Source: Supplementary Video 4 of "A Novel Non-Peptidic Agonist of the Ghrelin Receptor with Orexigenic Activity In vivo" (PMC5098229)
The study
The authors synthesise small 2-pyrones and 2-pyridones and test one of them, pyridone 8, on the ghrelin receptor (GHS-R1a) in cultured cells, and on food intake in mice.

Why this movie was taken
It belongs to a set of four live calcium-imaging videos. Two cell types were imaged, HEK293a cells expressing GHS-R1a-EGFP and the embryonic mouse hypothalamic line mHypoE-N38 (endogenous GHS-R1a), with pyridone 8 or the known receptor agonist MK-0677 (positive control). The caption does not say which is shown; file order and cell shape suggest mHypoE-N38, but the compound is uncertain. Green is the calcium dye Fluo-4 (brighter when calcium rises); if the cells are HEK, receptor EGFP also contributes green. One confocal field, single panel, 180 frames. According to the methods, a field was imaged for 1 min without compound (10 s intervals), then 2 min after adding it (1 s intervals); how this maps onto the frames, including the frame of addition, is not stated. Scale bar 20 µm.

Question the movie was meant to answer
Does the calcium signal change in these cells when the compound is added, and if so when, in which cells and how?

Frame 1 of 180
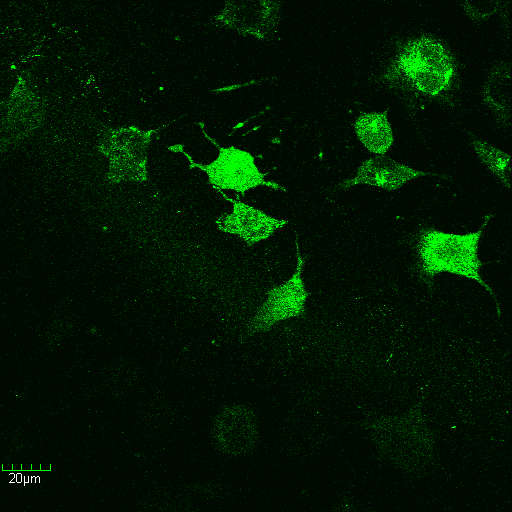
These cells, probably hypothalamic mHypoE-N38 neurons, carry the ghrelin receptor GHS-R1a, through which ghrelin promotes feeding. From other work, an agonist makes this receptor activate Gq, and phospholipase C then produces IP3, which releases calcium from the endoplasmic reticulum (PMC6032407). Cytosolic calcium rises within seconds, often sustained by entry across the plasma membrane, until pumps return it to the store or export it. The experiment asks whether the added compound, pyridone 8 or MK-0677, triggers that sequence, which Fluo-4 would report as brightening.

The cells are presumably at rest before compound, although the frame of addition is not given. Several extend thin, branching processes from compact bodies, fitting a neuronal line, and none has the sharp plasma-membrane outline that receptor-EGFP gives the HEK cells in the study's companion recordings. Their starting signals differ widely: the multipolar cell near the centre and the angular cell to its right are bright throughout the soma, while others are barely above background. Fluo-4 intensity also depends on dye loading, cell thickness and focus, so these differences cannot be read as resting calcium, and each cell must serve as its own baseline. A few cells show patchy signal beside or around a dimmer, nucleus-like area, suggesting dye trapped in organelles. The brightest soma is near saturation, so it could hide a further rise.

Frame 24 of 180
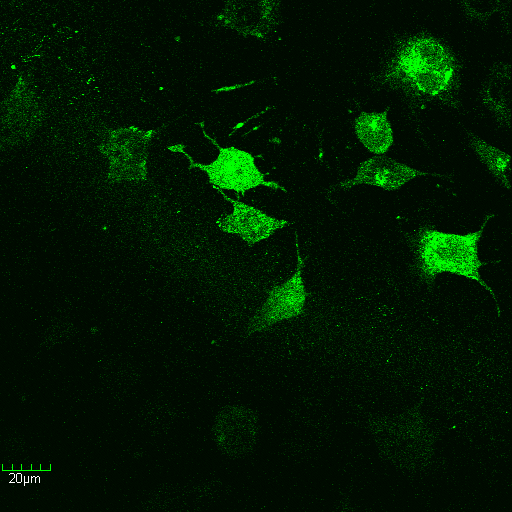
The cells show no cytosolic calcium rise: no soma or process gains Fluo-4 signal beyond frame-to-frame noise. Instead several drift slowly downward. By frame 24 the tapered cell below the central pair has lost about a sixth of its signal above background, and the cell just below the central one, the upper cell of the touching pair and the right angular cell have lost less than a tenth. The lower cell of the pair and the round cell at upper right stay level. Leak from the stores and entry across the membrane are therefore probably balanced or slightly exceeded by pumping, with no sign of a large IP3-driven release, although bleaching or slow refocusing could produce the same small loss. The near-saturated central cell can't exclude a small rise.

The faint process of the lower cell in the touching pair becomes somewhat easier to follow without its soma brightening, so a slight focus shift explains this better than local calcium entry. If each frame is one second of a 60 s baseline plus 120 s recording, this is still pre-compound rest. If the baseline has only about six frames, the cells have not yet visibly responded.

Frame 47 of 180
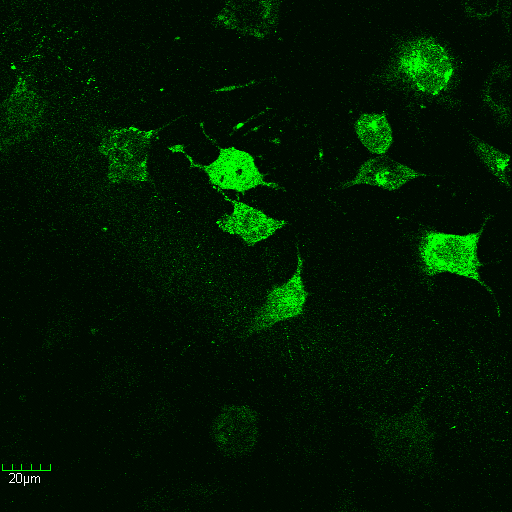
The cells still show no clear agonist-like calcium transient. The tapered cell keeps dimming until about frame 41, losing roughly a quarter of its remaining Fluo-4 signal, and the cell below the central one dims less; both then recover in a single step at frame 42 to about their starting level. The angular cell left of centre steps up with them and gains further by frame 47, mainly along its edge and in the process from its corner.

A small calcium rise could contribute, but a jolt to the focal plane explains the step better, because it moves opposite sides of the dish in opposite directions. Around frames 42 to 45, specks on the substrate near the upper right cells dim by roughly a third to a half while those at the left brighten, as expected if a tilted dish shifts relative to the optical section. The round cell at upper right loses its surrounding haze in the same frames, and the touching pair's lower cell loses the tip of its process. In the central cell, sharp dark spots emerge by frame 47 where a fainter one was already hinted at, so these are more likely dye-excluding vacuoles coming into focus than newly formed ones. Adding compound can jolt the focus like this, but these frames can't show that it happened here.

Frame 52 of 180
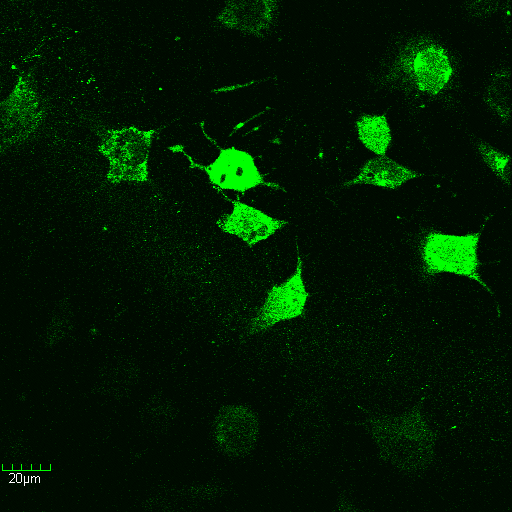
Cytosolic calcium rises in most cells almost together. Between frames 47 and 49 the upper cell of the touching pair nearly doubles its Fluo-4 signal above background, peaking at about frame 50. The central, tapered and right angular cells, the cell below the central one and the left angular cell are more than halfway up by about frame 51, and the central soma becomes almost fully saturated. The lower cell of the pair gains about a quarter, the round cell less, and even the faint cells in the lower field brighten slightly. No wave passes from cell to cell, so a shared stimulus, such as compound reaching GHS-R1a and triggering IP3-driven store release, fits better than spread between neighbours.

The right angular cell's dimmer, nucleus-like centre fills in, as would happen if calcium diffused through nuclear pores and lit nuclear dye. Focus still adds something: the round cell changes outline, and the right angular cell's margin and lower process fade as its soma brightens. It cannot explain the jump, though, because the substrate specks shifted mainly at frames 42 to 45 and hold nearly steady while the somata brighten. The compound could have arrived with that jolt, but the frames do not show it.

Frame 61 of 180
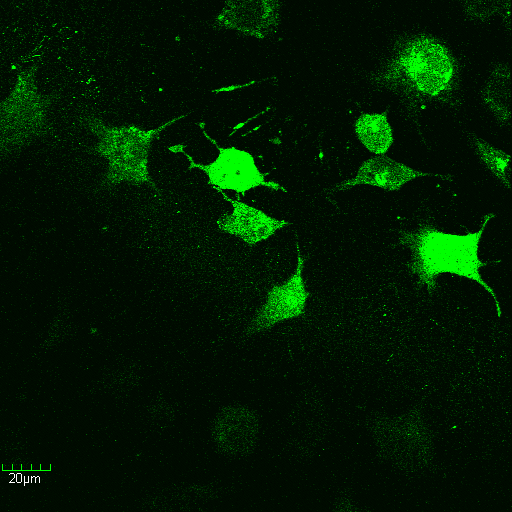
The cells remain in a shared calcium rise but now diverge in phase. The upper cell of the touching pair has already lost nearly half of its Fluo-4 gain, and the tapered cell and the cell below the central one have begun to dim, as pumps start to outpace release. The right angular cell brightens until its soma is almost entirely saturated, and the central, round and left angular cells are also near their highest levels so far, so release or entry still exceeds clearance there. Differences in receptor number, store content or pumping could set these different peak times.

The focal plane drifts back over the second half of the interval: substrate specks near the upper right cells regain their brightness, thin processes appear together on the left and right angular cells and the lower cell of the pair, and the central cell's vacuoles shrink from view. These processes were probably already there, since neurites don't grow this far in a few frames.

This return is useful, because the plane is now close to that of frame 24, and at a similar plane almost every soma is brighter than it was then. Refocusing alone would have undone the gain, so the calcium rise is probably real, though nothing yet links it to the compound.

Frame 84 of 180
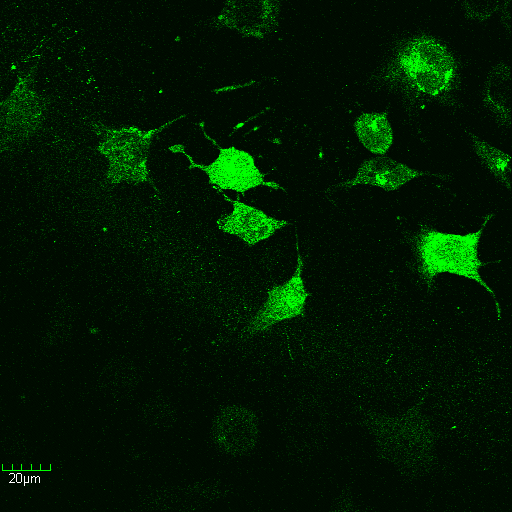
Cytosolic calcium is falling in almost every cell, so the shared transient is ending. The upper cell of the touching pair, first to peak, is back to about its frame 24 level, and its lower neighbour has also lost its gain. The right angular cell stays near saturation for roughly the first half of the interval, then dims progressively, and a fainter, nucleus-like centre reappears. Pumps now probably outpace release and entry, at different times in different cells. A rise within a few frames followed by decay over tens of frames is what receptor-driven store release usually produces as calcium is pumped away.

The central cell also drops below saturation. In the round cell and the upper cell of the pair, the nucleus-like area dims while patches beside it persist. Falling calcium would darken free nuclear and cytosolic dye but leave dye trapped in organelles bright.

The tapered cell dips by about frame 76, partly recovers, and ends only slightly below its level at 61, which argues against uniform bleaching. Focus still contributes, because the upper right substrate specks dim somewhat, the left angular cell sharpens and a fine process appears below the tapered cell. Nothing here ties the transient to compound.

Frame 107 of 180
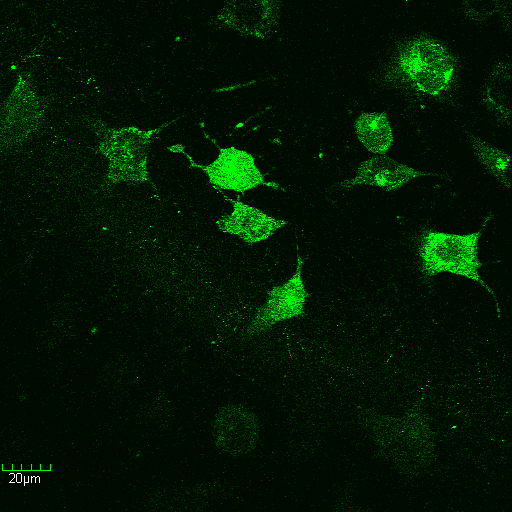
The right angular cell continues to lower its cytosolic calcium, probably as pumps return it to the endoplasmic reticulum or export it. Its Fluo-4 signal above background falls by about a quarter through the interval without a second rise, most strongly in the nucleus-like centre, which now stands out against a brighter surrounding rim. Nuclear calcium usually follows cytosolic calcium through the pores, while dye trapped in perinuclear organelles would keep the rim bright. A rise and fall over tens of frames fits a slow transient better than a brief IP3 spike.

Most other cells decline less, by about a tenth: the central soma becomes mottled, and the left angular, round and upper pair cells, the cell below the central one and the tapered cell all dim a little. The pair's lower cell loses about as much. The right angular cell's larger loss fits real calcium clearance. However, it, the round cell and the pair's upper cell now lie about a fifth below where they began, and the upper right substrate specks and the processes of both angular cells fade too. Bleaching, dye loss or refocusing therefore probably adds to the decline. No shared new response appears that could mark compound action.

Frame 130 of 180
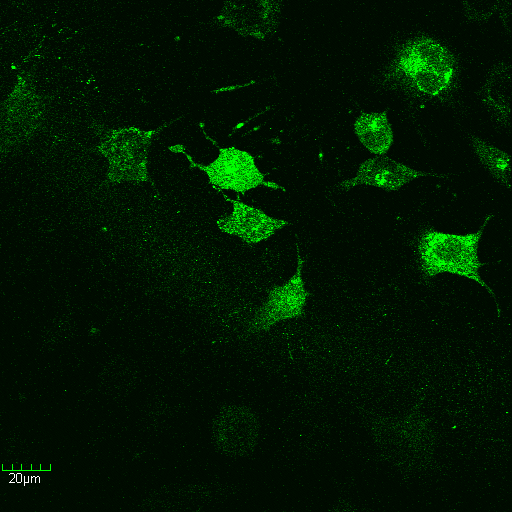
The cells are probably settling at lower, steadier cytosolic calcium, with leak and entry again nearly matched by pumping. The right angular cell's decline has largely levelled off: its Fluo-4 rim stays bright around the dimmer nucleus-like centre, with no second rise. The touching pair stays level too. The tapered cell now loses about a fifth of its signal, most clearly in its formerly brightest part, and the left angular cell loses nearly as much. The central cell and the one below it lose less. Slow calcium clearance, bleaching, dye loss or a small focus change could each contribute to these late losses.

The round cell keeps the same two dim, nucleus-like areas ringed by bright patches that it has shown since the start, and its signal no longer falls. These areas could be nuclear lobes, two nuclei or dye-poor vacuoles. No cell shows an abrupt rise that could mark a new receptor response.

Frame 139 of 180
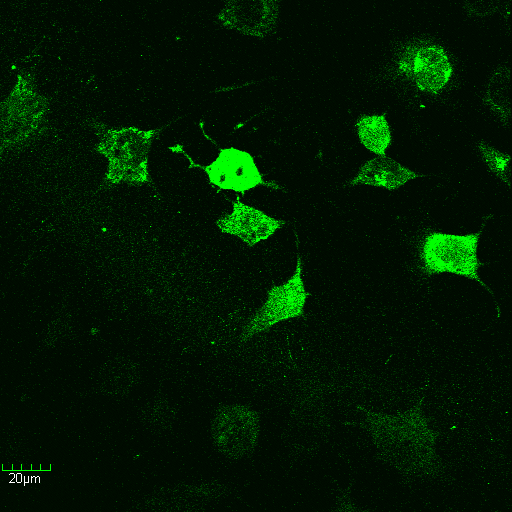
Cytosolic calcium is probably rising again in several cells together, but a sudden focus shift overlaps its start. The tapered cell creeps up first, from about frame 133. Between frames 137 and 139, Fluo-4 then jumps in the central cell, which saturates, in the right angular cell and, by about two thirds, in the upper cell of the touching pair. The nucleus-like centre of the right angular cell brightens but stays dimmer than its rim, as expected if calcium is beginning to spread through nuclear pores. The lower cell of the pair and the cell below the central one change less, while the faint cells in the lower field begin to brighten. Near-simultaneous onset would fit a shared stimulus, such as compound reaching GHS-R1a and triggering store release.

However, the central cell's vacuoles reappear, the round cell loses its haze, the pair's upper cell narrows and thin processes fade. Substrate specks near the upper right cells dim sharply while several at the left brighten, so the optical section has moved relative to a tilted dish, much as at frames 42 to 45. Adding something to the dish could cause such a jolt, but the frames don't show it. If the gain persists or evolves at stable focus, a calcium response becomes more convincing.

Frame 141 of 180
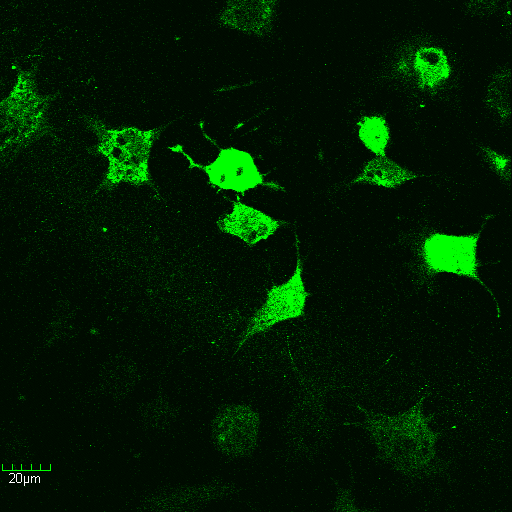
Cytosolic calcium is now convincingly rising in all the cells that can still report it, probably through release from the endoplasmic reticulum. Fluo-4 climbs stepwise over two frames in the right angular cell and the upper cell of the touching pair until both somata saturate, and the angular cell's nucleus-like centre fills in completely. The tapered cell, the cell below the central one and the pair's lower cell gain by about a sixth to a fifth. The left angular cell rises by about half, and the dim cells at the upper edge and lower right by about half or more, so small absolute gains there hide large relative ones. The central cell was already saturated, so it can't report a further rise.

A focus shift no longer explains the brightening, because the substrate specks hold nearly steady after frame 139 while the somata keep climbing. Processes of the tapered and left angular cells become clearer, and vacuoles stand out in the left angular cell as dye around them brightens. A dark compartment opens inside the round cell, probably a dye-free vacuole, because a nucleus would be expected to fill with signal.

A near-synchronous rise without a travelling wave fits a shared stimulus such as GHS-R1a activation, with uneven responses perhaps reflecting receptor or store differences. Compound addition remains unconfirmed.

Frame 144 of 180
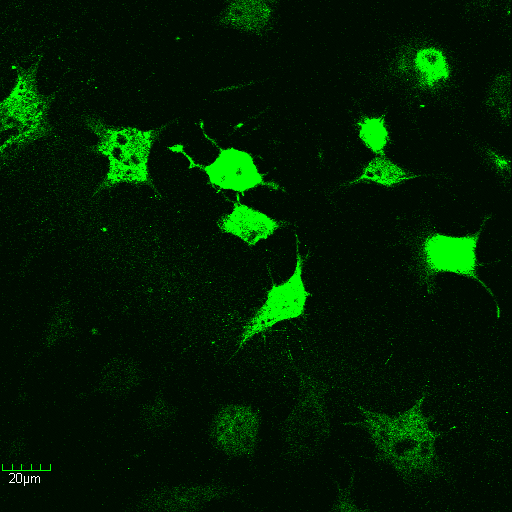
Cytosolic calcium keeps rising across the field while the early responders stay high. The right angular cell and the upper cell of the touching pair remain saturated, so release or entry still probably outweighs clearance, though neither can show a further rise. Fluo-4 builds over three frames in the tapered cell, which is now mostly saturated, in the cell below the central one, the pair's lower cell and the round cell. The dimmest cells gain proportionally most: the left angular cell rises by about two fifths, and the multipolar cell at lower right and the cell at the upper edge by two thirds or more. Slower IP3 build-up or lower receptor levels could delay the cells that lag.

The focal plane changes little over these frames, since the substrate specks barely shift, so most of this gain is probably calcium. The central cell's vacuoles shrink and the lower right cell gains a distinct dark, nucleus-like area as its cytoplasm brightens. Fine spikes appear along the tapered cell's edge within three frames, one following a dotted track already faintly visible earlier. They are therefore more likely existing fibres lit by brighter dye than new outgrowths. The link to compound remains unproven.

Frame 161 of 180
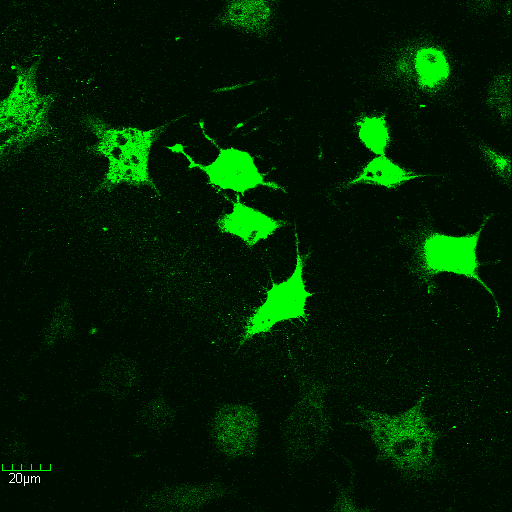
The cells sustain and extend the cytosolic calcium rise. The tapered cell, already mostly saturated, fills in almost completely by about frame 150, and the cell below the central one saturates over most of its soma by about 145 to 150. The pair's lower cell climbs more slowly, reaching near saturation by about 153 and then levelling off. The round cell also fills in around its dark compartment. The early responders stay saturated, so their plateau could hide a partial decline.

Focus explains little of this gain: the pair's lower cell keeps its vacuoles and processes while its cytoplasm brightens, and the left angular cell's vacuoles barely change. Empty background stays almost level, which argues against raised detector gain. The left angular cell and the cell at the upper edge gain further, while the dim lower right cell rises until about frame 153 and then eases back.

In other cells, Gq-linked receptors often drive store release followed by store-operated entry, as muscarinic receptors do (PMC3716919), which could sustain such a plateau. Staggered, uneven responses may reflect receptor or store differences, but compound action remains unconfirmed.

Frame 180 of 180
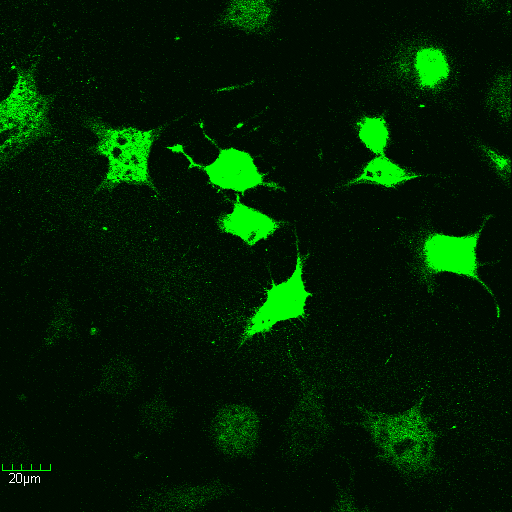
The responding cells hold their cytosolic calcium high to the end of the recording, with no visible return toward baseline. The central, tapered and right angular cells, the cell below the central one and the pair's upper cell stay saturated, so a slow decline or further rise would be hidden. The pair's lower cell stays level just below saturation. The round cell's dark compartment shrinks and then fills in by frame 180, through either rising calcium or a small focus shift. The left angular and dim lower right cells dip around frame 170 and recover; some left-hand substrate specks dip with them, so this is probably focus rather than calcium.

A plateau lasting about 40 frames contrasts with the earlier rise at frames 48 to 50, which decayed within tens of frames. It fits continued entry after store release, slowed clearance, or a second and stronger stimulus; a leaky membrane or calcium ionophore would also look like this. If compound was added at frame 60 of a one-second series, the first transient preceded it and this rise came well over a minute later, slow for a Gq-coupled receptor. Additions near frames 42 and 137, when the focal plane was jolted, would fit better. Neither the timing nor GHS-R1a dependence can be established from this movie alone.

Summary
GHS-R1a couples to Gq: in other cells, agonists release calcium from the endoplasmic reticulum through IP3 (PMC6032407), entry often sustains the rise, and pumps reverse it. Here the cells raised calcium twice. Fluo-4 drifted slightly down until a focal jolt at frames 42 to 45, then rose at 48 to 51 in most cells almost together. The upper cell of the touching pair nearly doubled within two frames and was back to its earlier level by 84. The right angular cell peaked later, at about 64, and declined through 107. Focus moved too, but the jump came after the substrate had stopped shifting, and when the plane returned at 58 to 70 every soma was still brighter than before. This was probably a real, shared transient.

A second, stronger rise began at frames 137 to 141, again with a focal shift. The central, right angular and upper pair cells saturated by 141, the tapered cell and the one below the central cell mostly by 145, and the pair's lower cell came near saturation by about 153. Most responders stayed saturated through 180, so a partial decline would be hidden.

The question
The movie answers this partly. Calcium probably rises twice, transiently from frame 48 and lastingly from about 138, in nearly all cells. The second rise continues after the substrate is stable, so focus alone cannot explain it, and empty background stays almost level, which argues against raised detector gain. Faint cells gain less in absolute signal but often severalfold above background; some of that may be focus, because the dish appears tilted. Saturation prevents measuring amplitude. The first rise decays like the responses in the study's receptor-EGFP HEK recordings. The other recording of similar neuron-like cells also ends in one abrupt, sustained rise. Compound identity and addition time are unknown, it is unclear whether the second rise had a separate trigger, and none of the four movies is identified as a vehicle or antagonist control, so the movie can't attribute either rise to GHS-R1a.

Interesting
Touching cells respond differently. In the first rise the pair's upper cell nearly doubles while its lower cell gains about a quarter; in the second, the upper cell saturates by frame 141 and the lower nears saturation about 12 frames later. Contact therefore doesn't impose synchrony, perhaps because receptor or store content differs. I am fairly confident of the difference, less of its cause. Unsaturated ratiometric imaging, followed by receptor staining of the same cells, could test this.

The tapered cell shows many fine spikes along its edge by about frame 144, only three frames after they were mostly invisible. Brighter dye revealing existing fibres is the likeliest explanation, since one follows a track faintly visible before. Calcium-driven filopodia, or retraction fibres left by a slight contraction, remain possible. My confidence is low to moderate. A membrane marker with calcium chelation would distinguish these.

Rounded, dye-poor compartments appear in the left angular cell, the central cell and the pair's lower cell. They are probably vacuoles, enlarged endosomes or lipid droplets, possibly reflecting stress. Similar compartments show in the other recording of neuron-like cells when calcium rises, so they may be a feature of the line or its dye loading. I am fairly sure they exclude dye, but not of their identity. Dextran uptake, lysosomal dyes and lipid stains, with z-stacks, could identify them.

